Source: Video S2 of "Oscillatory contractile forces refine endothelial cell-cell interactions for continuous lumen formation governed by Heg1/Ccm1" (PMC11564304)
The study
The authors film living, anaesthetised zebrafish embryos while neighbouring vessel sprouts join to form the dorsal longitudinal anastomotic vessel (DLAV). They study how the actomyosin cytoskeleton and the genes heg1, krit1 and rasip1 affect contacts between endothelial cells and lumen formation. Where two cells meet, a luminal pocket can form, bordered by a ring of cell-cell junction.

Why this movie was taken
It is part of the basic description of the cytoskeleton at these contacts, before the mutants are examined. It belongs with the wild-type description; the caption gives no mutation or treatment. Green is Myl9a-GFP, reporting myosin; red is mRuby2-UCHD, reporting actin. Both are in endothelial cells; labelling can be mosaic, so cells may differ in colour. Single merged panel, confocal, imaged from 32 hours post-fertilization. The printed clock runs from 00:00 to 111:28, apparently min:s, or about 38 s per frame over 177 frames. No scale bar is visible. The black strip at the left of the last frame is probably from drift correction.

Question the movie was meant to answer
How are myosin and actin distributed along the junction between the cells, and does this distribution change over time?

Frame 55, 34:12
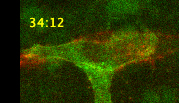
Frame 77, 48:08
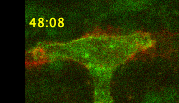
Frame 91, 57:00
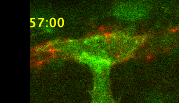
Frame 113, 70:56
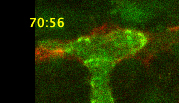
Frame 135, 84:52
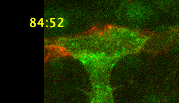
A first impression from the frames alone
Myosin rises and falls at the tip-stalk border in step with its shape: straight when rich, bowed ventrally when poor. Seen: myosin builds up at this border and it lies nearly straight around 30, 56-57, 84-87 and 111 min. It bows into the stalk around 36, 47, 79-81 and 102 min, when myosin is weak. A thin actin line usually marks the border in both states. The earlier notes measured a rank correlation of -0.74 between myosin and bow without delay, and the same when the border was located from actin alone, so it is not just myosin moving the apparent edge. Known: Myl9a lies along wild-type junctional rings, and brief hotspots have been reported. Inference: this border works as an intermittently contracting cable that gives way between pulses. Repeated relaxation and recoil, rather than steady junctional tension, would be a less expected way to shape a ring. Alternatives are the stalk pulling ventrally between pulses, or the border tilting in and out of the focal plane.

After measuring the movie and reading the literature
Vessel junction flattens when its motor protein peaks
In one zebrafish embryo, the lower edge of a forming vessel's cell-contact ring flattened at all three peaks of the motor protein myosin, but one of four flat phases came without a peak; this fits the pulsed contractions the authors already describe.

The decisive tests of a contracting cable (3D length, junction marker, cutting, myosin inhibition, other embryos) cannot be run on this movie, and one test that could be run went against part of the claim.

Where two endothelial cells meet in a forming vessel, a ring of junction encloses the future lumen. The first reader proposed that its lower side, across the top of the stalk, flattens when rich in myosin and sags when poor. I traced this border from actin alone. All 3 of 3 myosin peaks (29, 57, 86 min) fall within 2 min of a flat phase. The converse is looser: 3 of 4 flat phases have a peak, and 3 of 4 bowed phases have below-trend myosin. At 70 min the border is at its flattest with myosin below trend; at 61 min it is bowed with myosin above trend. The detrended correlation is -0.57 at zero lag (p about 0.02), weaker than the -0.74 claimed.

The association is local. Myosin on the flanks of the line, the dorsal edge and the right tip does not follow the bow, nor does actin signal along the border. Removing any 16-min block leaves it. But it needs shoulder points well outside the stalk: with points close to it the correlation falls to -0.33 and -0.14. The bridge rises and falls relative to its shoulders; bending of the short span over the stalk is not shown. Dividing myosin by tip or stalk signal leaves about -0.4, of borderline significance, and undetrended ratios show no negative relation worth the name.

Seen: an association, in projection, at one border of one embryo. Untested: contraction, tension and cause. Intermittent local contraction remains the best explanation; displacement by the stalk or other parts of the ring, and tilt in depth (images may be projected stacks), remain open. The cycle was testable in none of the five other movies opened. In Video S3 ring irregularity falls as myosin rises, mainly in one final constriction.

The biology is largely the authors' own. They caption this video as oscillatory actomyosin, mark myosin at this border in Fig 1E, unroll its pulse in Fig 1F, and conclude that constrictions straighten junctions. They support this with mutants and optogenetic RhoA. A companion paper describes myosin hotspots with local straightening. What remains is a single-border time course with exceptions, so I score interest low.

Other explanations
1. Pull or push from elsewhere (stalk, lumen, shoulders) moves the bridge and myosin accompanies it. For: no lead of myosin at 38 s sampling; shoulder-point height itself correlates with bow (+0.39); anchor dependence; at 70 min right-tip myosin is at its highest relative to trend of the five flat phases, during the constriction of Fig 1G. Against: right-tip myosin overall does not follow bow (+0.04); the central band alone does. About 20%.
2. Tilt or depth change in a projection. For: Methods mention maximum- or sum-intensity projections, and depth is lost; not testable here. Against: tip and neighbouring green signals steady through the 102 min sag, actin signal unrelated to bow. About 12%.
3. Shared brightness changes. For: normalised correlations weaken. Against: -0.41 remains with tip, stalk and dorsal signal removed. About 8%.
Edge artefact from bright myosin: unlikely, because the outline is from actin.

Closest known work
Nearest opened: PMC11564304 (source): same movie, same pulses, same conclusion (oscillatory contraction straightens junctions). Left as new: only the bow/myosin time course at one border, with its exceptions. PMC11550478 (opened, passages): same group; wild-type Myl9a hotspots with "local straightening or constriction" that disperse quickly; in the passages read, not followed through repeated cycles. PMC6105311 (opened, passages): zebrafish aortic EHT, closing-speed oscillations of 39.7 min; slow endothelial rhythm, other process. Abstracts only: PMC6119192 (oscillating junction-based lamellipodia), PMC5703647 (myosin II and junction length fluctuations), PMC4445457 and PMC7403717 (pulses and ratcheting in Drosophila).

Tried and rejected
Myosin moving the apparent edge (actin-only trace keeps the relation). Whole-cell up-and-down motion (dorsal edge position unrelated to bow). Compaction of a fixed myosin amount (length changes too little). Myosin leading shape (peak at zero lag; rates of change also correlate best at zero, -0.56). General pull by the right tip (right-tip myosin +0.04). Undermined but not rescued: bending of the short span over the stalk (inner anchors -0.33 and -0.14). A check failed on a variable name and was rerun as a check.

